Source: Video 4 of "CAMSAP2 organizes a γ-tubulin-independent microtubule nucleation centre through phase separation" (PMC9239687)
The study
The authors work with purified proteins, not cells. They mix recombinant mouse CAMSAP2 with tubulin from pig brain and test, by pelleting, light microscopy and electron microscopy, whether and how CAMSAP2 affects the formation of microtubules.

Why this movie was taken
It is a magnified view of a small region from a larger time-lapse. Preformed condensates of full-length GFP-CAMSAP2 were fixed on a coverslip through an anti-GFP antibody. A solution of 10 µM tubulin, 0.5 µM TMR-labelled tubulin and 50 nM free GFP-CAMSAP2 was then added and filmed by TIRF microscopy at 37°C. There are two side-by-side panels, apparently the same field: left, magenta, TMR-tubulin; right, green, GFP-CAMSAP2 (colours inferred from the labels used in the experiment; no labels are visible in the frames). The field is 8.2 µm × 8.2 µm, presumably per panel. Images were taken every 5 s (0.2 frames/s) for about 20 min; no clock is printed.

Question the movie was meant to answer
What do the tubulin and CAMSAP2 signals do over time at and around the fixed CAMSAP2 foci?

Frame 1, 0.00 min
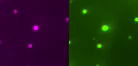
CAMSAP2 condensates anchored to the glass have already concentrated tubulin, but no microtubule has visibly grown from them yet. The larger GFP-CAMSAP2 foci each coincide with a compact TMR-tubulin spot, and the biggest focus holds the most tubulin. The faintest CAMSAP2 foci show little or none, perhaps because they contain too few molecules. Since the condensates were made beforehand, this tubulin was probably recruited from solution before the first frame, although some GFP bleed-through could add to the match.

Microtubules are polymers of αβ-tubulin dimers. Starting one is hard, because small oligomers fall apart before they reach a stable size; extending an existing one is much easier. From other work, 10 µM tubulin generally supports elongation but rarely spontaneous nucleation, so cells rely on templates such as the γ-tubulin ring complex. CAMSAPs are known for binding and stabilising free minus ends. With no γ-tubulin listed in this mix, the experiment asks whether CAMSAP2 foci can themselves gather tubulin and lower that barrier.

Between the foci, the tubulin signal is diffuse and without filaments, as expected for mostly unpolymerised dimers. The foci are too small to resolve inside, so the tubulin there could be dimers, oligomers or very short polymers. Filaments emerging from the foci would favour nucleation there; filaments landing from solution would argue for capture.

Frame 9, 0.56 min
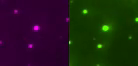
The CAMSAP2 foci are still in a tubulin-loading phase: over about half a minute none has sent out a visible microtubule, and none has captured one from solution. Tubulin may be building up slightly. The focus below the largest one looks a little richer in TMR-tubulin, and the two faint CAMSAP2 foci now show a barely detectable trace, close to the noise. Spots at the field edge also look stronger, but a small drift of the field could explain that.

The GFP-CAMSAP2 foci do not brighten in parallel, so any gain is more likely tubulin binding to CAMSAP2 already there than bleed-through or condensate growth. The diffuse GFP signal dims somewhat, through bleaching or loss of free CAMSAP2 to surfaces; these frames cannot separate the two.

A lag like this is expected if tubulin must first assemble into a stable nucleus, though polymers too short to resolve could already be present.

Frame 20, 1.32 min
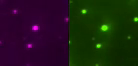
The CAMSAP2 foci remain in a lag phase for outgrowth while they go on loading tubulin: over these 45 seconds, none sends out a resolvable microtubule and none captures one from solution. The TMR-tubulin at the lower focus is now nearly 30% above its starting level, against about 20% at 0.56 min, and the largest focus has gained about 8%, probably an underestimate because its centre is near display saturation. The upper-left focus is unchanged within noise, and the traces at the two faint foci remain weak.

GFP-CAMSAP2 at the same foci stays within about 5% of its starting level and the diffuse tubulin signal does not rise, so bleed-through or a brighter background is a poor explanation. Tubulin is therefore probably still binding CAMSAP2 that was already there, and the sites are not yet filled. The amount says nothing about how that tubulin is arranged: subunits could be gathering as dimers, oligomers or a nucleus inside a diffraction-limited spot.

The GFP-CAMSAP2 foci keep their relative spacing and neither merge nor clearly enlarge, as expected for antibody-anchored condensates. The free CAMSAP2 in solution is thus not visibly enlarging them on this timescale.

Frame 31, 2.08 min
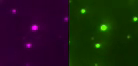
The CAMSAP2 foci are still without outgrowth at two minutes, but they keep filling with tubulin. None sends out a resolvable microtubule, while the TMR-tubulin at the lower focus reaches nearly 1.5 times its starting level and the largest focus is up by about 12%; GFP-CAMSAP2 rises by less than 10% and the foci keep their sizes and spacing. The tubulin spot at the left edge disappears only because the whole field drifts, which supports drift as the reason edge spots seemed to change earlier.

The longer lag makes one earlier possibility less likely. In other in vitro work, plus ends grew at about 1.6 µm per minute and minus ends at about 0.4 µm per minute (PMC7280788), so a microtubule whose free plus end started at the first frame should by now extend well beyond its focus. Any polymer inside is therefore probably very recent, unstable or held back from growing, unless it points out of the thin TIRF layer. Two explanations for the lag stay open: the foci may have to gather enough tubulin first, since loading is not finished, or ordering the gathered dimers into a stable nucleus may be the slower step.

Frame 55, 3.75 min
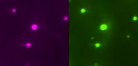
The lag has ended at one focus: the CAMSAP2 condensate below the largest one now carries a thin tubulin filament, most likely a microtubule. It is absent at 3.19 min, already about 1.2 µm long at 3.26 min, unchanged to about 3.5 min and about 1.5 µm at 3.75 min, with one end at the focus. The attached end and the later lengthening favour nucleation there, with growth outward at the free end.

The first micrometre appears within one frame step of about 5 seconds, far faster than a plus end can grow (about 1.6 µm per minute in PMC7280788). The polymer had therefore probably grown tilted out of the TIRF layer before settling onto the glass. Capture of a short microtubule from solution is also possible, though none was seen approaching.

GFP-CAMSAP2 faintly marks the same filament, so some probably binds along the lattice as well as remaining in the focus. The upper-left focus shows a fainter GFP streak, too weak to call a second microtubule.

Tubulin keeps accumulating in the foci. The lower focus, which has gained the most relative to its start (about 1.6-fold), is the first with a filament, while the largest has none despite holding the most tubulin. Total tubulin alone therefore does not set when outgrowth starts; how heavily each condensate is loaded might matter, but one case cannot show it.

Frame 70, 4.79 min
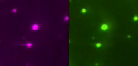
The microtubule at the lower CAMSAP2 focus keeps growing outward with one end still held there. Its TMR-tubulin signal reaches about 2.0 µm from the focus centre at 4.3-4.6 min and about 2.2 µm at 4.8 min, up from about 1.5 µm at 3.75 min, and the gain is kept.

The average, roughly 0.6-0.7 µm per minute, lies between the speeds reported for minus ends and plus ends in other in vitro work (about 0.4 and 1.6 µm per minute, PMC7280788), so it does not tell which end points outward. CAMSAP2 is known to slow minus-end growth, polarity is not marked, and a faint tip near the glass gives only a rough length.

GFP-CAMSAP2 along the filament stays faint and does not visibly accumulate there. The GFP streak at the upper-left focus has gone, making a microtubule there less likely. The other foci show no clear outgrowth, so their onset is not synchronous, although the main condensates still take up tubulin: the lower one is now about 1.7 times and the largest about 1.3 times its starting level, with little change in GFP-CAMSAP2.

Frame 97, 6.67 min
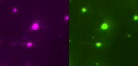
The microtubule at the lower CAMSAP2 focus has nearly stopped lengthening while one end stays held there. Its TMR-tubulin signal reaches about 2.3-2.4 µm from the focus, up from roughly 2.2 µm, so growth has slowed to about 0.1 µm per minute. Pausing, tilt of the tip out of the TIRF layer or an outward minus end all remain possible. The far part brightens into a faint spot from about 5.7 min, probably because it lies closer to the glass.

GFP-CAMSAP2 faintly traces the filament, so some CAMSAP2 probably binds the lattice while most stays in the focus.

The largest focus may also be starting outgrowth: from about 6.0 min its tubulin extends on the upper side and toward the lower left, with a weak GFP match at the lower left. Short microtubules emerging in more than one direction would explain this better than tubulin spreading evenly around the condensate, but no separate filament is resolved. Its total tubulin is now almost 1.5 times the starting level, while its GFP-CAMSAP2 has changed by about a tenth.

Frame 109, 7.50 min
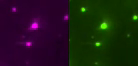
The largest CAMSAP2 focus now looks more likely to be sending out short microtubules. Its TMR-tubulin stretches into a tapered projection toward the lower left, strengthening through the interval and reaching roughly 1.2 µm from the centre, while a second extension of similar length sharpens on the upper right side. GFP-CAMSAP2 develops a matching lower-left point, so it probably coats the emerging polymer. Persistence in two fixed directions favours several microtubules sharing one focus over an even shell of tubulin, but the upper part is still too diffuse to count filaments.

The microtubule at the lower focus stays attached and hardly grows, holding at about 2.4 µm until 7.43 min. In the last frame its tubulin signal ends at about 1.6 µm, whereas the faint GFP line still reaches about 2 µm. This may be the start of shortening from the free end, or the outer part may have tilted away from the glass.

The upper-left focus keeps its tubulin within measurement noise and shows no outgrowth.

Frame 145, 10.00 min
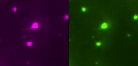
The lower CAMSAP2 focus has lost its visible microtubule, and the largest focus first carries two and then loses one. The lower filament's TMR-tubulin recedes toward the focus, from about 1.6 µm at 7.50 min to 1.2 µm at 7.57 min and a faint stub at 7.64 min, and is gone by 7.78 min; it does not return by 10 min. Counting the drop that began just before 7.50 min, this is about 1.2 µm in 10 seconds, at least 7 µm per minute, which fits catastrophe and depolymerisation from the free end. The faint GFP line fades slightly later, by 7.9 min, so detachment or swinging out of the TIRF layer is not fully excluded. If it did depolymerise, the sparse CAMSAP2 along the lattice was not enough to prevent it, and the focus did not visibly renucleate within two minutes.

At the largest focus, the lower-left projection becomes a thin tubulin line reaching about 1.5 µm, with faint GFP-CAMSAP2 along its base, which strengthens the case for a microtubule. The upper-right extension becomes a straight streak of about 1.3 µm, strongest near 8.75 min and matched by GFP-CAMSAP2, then drops out within about 10 seconds between 9.10 and 9.24 min. That abrupt loss while its neighbour persists suggests two separate microtubules, one of which underwent catastrophe or left the glass.

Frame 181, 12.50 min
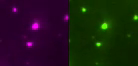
The largest CAMSAP2 focus has now lost its lower-left microtubule too, so none of the three probable filaments has lasted. Its TMR-tubulin line, about 1.5 µm long at 10.00 min, weakens at 10.21 min and is mostly gone by 10.35 min. Only a faint stub at the focus comes and goes afterwards, and the weak GFP-CAMSAP2 at its base fades as well. As at the lower focus, this speed fits catastrophe, but detachment or tilting out of the TIRF layer is not excluded.

The same focus holds a short, diffuse tubulin extension on its upper side, growing clearer toward 12.50 min. This may be a new short microtubule, perhaps pointing steeply away from the glass, but no filament is resolved and GFP-CAMSAP2 shows no clear point there.

The condensates keep their CAMSAP2 after losing their filaments, and tubulin still accumulates slowly: the lower focus now holds about twice its starting amount, and the upper-left one about 1.6 times although it has grown no clear filament. The foci thus outlast the polymers. The lower focus has still not visibly regrown one after more than four minutes, so outgrowth remains infrequent here.

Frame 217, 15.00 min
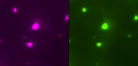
The largest CAMSAP2 focus probably sends out another short microtubule and loses it again. Its diffuse upper TMR-tubulin extension narrows into a faint upward ridge from about 12.9 min, lengthens to roughly 1.5 µm by 14.5 min, and drops out within one frame step between 14.58 and 14.65 min. A straight, lengthening and suddenly lost line fits a microtubule undergoing catastrophe, or one tilting off the glass, better than a loose cloud of tubulin, although the signal is weak. GFP-CAMSAP2 shows only a faint haze on the same side. What remains at 15.00 min is a diffuse extension toward the upper side and upper right, just under 1 µm long.

The lower focus goes about seven minutes without visible outgrowth, although its tubulin is now roughly twice the starting amount, so holding concentrated tubulin does not ensure prompt renucleation. From about 14.8 min a short tubulin projection appears on its lower-right side, in a different direction from the lost filament; it may be a first sign of renewed outgrowth. The foci do not merge, and their GFP-CAMSAP2 does not clearly change.

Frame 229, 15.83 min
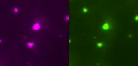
The lower CAMSAP2 focus is probably sending out polymer again after about seven minutes without a visible microtubule. The short TMR-tubulin projection on its lower-right side has persisted since about 14.8 min and lengthens from roughly 1.0 µm to about 1.5 µm from the focus centre by 15.83 min. That is about 0.5 µm per minute, close to the earlier filament's early growth. GFP-CAMSAP2 shows no clear matching line and the far end is faint, so a microtubule is likely rather than certain. It points in a different direction from the lost filament, which fits a new nucleation event at the same focus better than a regrown stub, and means that a focus can act more than once.

The largest focus holds a tubulin extension that now leans clearly toward the upper right and reaches about 1.3 µm, up from just over 1 µm at 15.4 min. The GFP-CAMSAP2 haze on the same side varies without a lasting gain. A new or tilting tethered microtubule would fit this better than an even cloud, but the line is not yet sharp. The other foci show no outgrowth.

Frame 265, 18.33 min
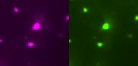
The largest CAMSAP2 focus is now probably extending a microtubule toward the upper right. Its tubulin extension narrows into a faint straight streak from about 16.5-17 min and reaches roughly 2.0 µm from the centre by 18.33 min, up from about 1.3 µm. This favours polymer over a loose cloud, which would not be expected to form a straight line. The net gain is only about 0.25 µm per minute, nearer the minus-end than the plus-end speed reported in other in vitro work (about 0.4 and 1.6 µm per minute, PMC7280788). An outward minus end, slow or interrupted plus-end growth, or a filament gradually settling toward the glass could explain it. A weaker tubulin branch pointing more directly upward suggests a second filament from the same focus, but it is not resolved.

GFP-CAMSAP2 follows the upper-right streak only weakly and remains concentrated at the focus. A small GFP point also returns on the lower-left side from about 17.5 min, where the earlier microtubule was lost, without a clear tubulin line.

At the lower focus, the new lower-right filament holds at about 1.5 µm until 16.25 min and is gone by 16.46 min. Renucleation there was thus probably real but brief, lasting about a minute and a half, and its sudden loss again fits catastrophe, with tilt or detachment not excluded.

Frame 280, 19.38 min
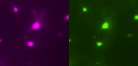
The largest CAMSAP2 focus now probably holds at least two microtubules, an early aster-like arrangement. Its weak upward TMR-tubulin branch brightens abruptly between 18.89 and 18.96 min into a streak distinct from the upper-right one, and by 19.38 min it reaches about 2 µm and the upper-right one about 2.4 µm from the centre. Two separate lines diverging from one condensate fit repeated nucleation there better than a single swinging filament or a loose cloud. The upward streak appears almost at full length and is brighter 1.1-1.8 µm out than near its base, so it more probably settled into the TIRF layer, or was captured, than grew out in view. The upper-right streak gains about 0.4 µm, still slow growth. A faint tubulin trace also reappears on the lower-left side, too weak to call regrowth.

The upper-left focus may be starting outgrowth for the first time: a very faint tubulin streak points away from the largest focus from about 18.9-19.0 min, reaching about 1 µm, and GFP-CAMSAP2 follows it from 19.17 min onward. A match in both signals over several frames makes a short microtubule there more likely than noise.

GFP-CAMSAP2 otherwise stays concentrated in the foci and only weakly marks the streaks. The lower focus remains without visible polymer.

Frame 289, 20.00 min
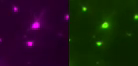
The largest CAMSAP2 focus is probably losing one of its two microtubules from view while keeping the other. Its upward TMR-tubulin branch is still about 2 µm long at 19.72 min, dims by more than half along its visible length within one frame step at 19.79 min, and is barely detectable at 20.00 min. A catastrophe could remove it that fast, but no tip is seen receding; because the branch also came into view abruptly, tilting back out of the TIRF layer is at least as likely. The upper-right filament holds at about 2.4-2.5 µm with no clear growth, and faint GFP-CAMSAP2 traces it. Neighbouring filaments behaving differently supports two independent polymers sharing one focus.

The upper-left focus keeps a weak streak of about 1 µm: its GFP-CAMSAP2 is unchanged to the last frame, while its tubulin fades somewhat, so a short microtubule there is likely but not secure. A faint lower-left trace persists at the largest focus without lengthening.

After 20 min the condensates have kept their CAMSAP2 to within about 15% but gained tubulin: roughly 2.2-fold at the lower focus, 1.7-fold at the upper-left one and at least 1.5-fold at the largest. They are durable foci that go on concentrating tubulin, from which a few filaments intermittently emerge, probably by nucleation.

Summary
Surface-anchored CAMSAP2 condensates keep concentrating tubulin and intermittently send out thin filaments, most likely microtubules. The main foci already hold TMR-tubulin at 0.00 min and go on loading it. The lower focus gains about 50% by 2.08 min and 2.2-fold by 20.00 min, the upper-left one about 1.7-fold and the largest at least 1.5-fold, while GFP-CAMSAP2 stays within about 15%. No filament is visible for just over three minutes, so outgrowth needs either enough loading or a slower step such as ordering dimers into a nucleus.

The lower focus carries a filament of about 1.2 µm from 3.26 min. It lengthens to about 2.2 µm by 4.8 min, slows, and disappears between 7.43 and 7.78 min, its tubulin signal receding from the free end. The largest focus projects tubulin toward the lower left (about 6.0-10.3 min, to 1.5 µm) and the upper right (about 6.0-9.2 min, to 1.3 µm). A weak upward ridge follows (12.9-14.6 min), then an upper-right filament that slowly reaches 2.4-2.5 µm and remains at 20.00 min, joined from about 18.96 to 19.72 min by an upward one. The lower focus sends out a second, short filament (14.8-16.3 min), and the upper-left focus probably a first one from about 19 min. Catastrophe would explain the losses, although tilting out of the TIRF layer could mimic it. GFP-CAMSAP2 marks the filaments only weakly, and the condensates outlast those that are lost.

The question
The movie answers this partly. Tubulin colocalises with the larger CAMSAP2 foci from 0.00 to 20.00 min and increases there without a matching GFP gain, so bleed-through cannot explain the increase. The paper's larger-field movie shows the same: across about 100 foci, tubulin roughly doubles by 3 min while GFP rises by about a fifth. Filaments appear with one end at a focus (3.26, 10.00, 15.83 and 19.38 min), and the diverging streaks suggest a small aster. GFP-CAMSAP2 stays mostly in the foci and faintly follows some filaments (3.75, 8.75, 20.00 min).

This favours nucleation at the foci, since no filament was seen landing from solution and, in other work, spontaneous nucleation needed about 15 µM tubulin (PMC7280788). Capture is not excluded at 5 s intervals, some filaments come into view at nearly full length, and there is no comparison without CAMSAP2. Few foci, faint filaments and unmarked polarity also prevent a nucleation rate or a test of minus-end anchoring.

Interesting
1. Tubulin-loaded foci differ in output. The largest produces most filaments but starts after the smaller lower focus, which had gained the most tubulin relative to its start; the lower focus then waits about seven minutes before a brief second filament. Size may affect nucleation probability while loading affects timing. Confidence is low with so few foci; measure onset and filament number against CAMSAP2 and tubulin content across hundreds of foci.

2. Filaments can disappear while their condensate persists, so sparse lattice CAMSAP2 may not prevent catastrophe. At the lower focus the signal recedes from the free end at 7 µm per minute or more, which makes depolymerisation likely there; for the other losses it is only possible. Faster imaging with TIRF plus epifluorescence would separate shrinkage, detachment and tilt, and GMPCPP-tubulin should suppress loss by catastrophe.

3. Visible growth is slow: about 0.6-0.7 µm per minute early at the lower focus and about 0.3 µm per minute for the last upper-right filament, against about 1.6 for plus ends and 0.4 for minus ends in other in vitro work (PMC7280788). Pausing, tilt or outward-facing minus ends could explain this, or tubulin still being drawn into condensates might limit supply locally. Confidence is low. Polarity could be marked with EB1 or a motor, growth rates compared with seeded microtubules, and tubulin exchange measured by FRAP.

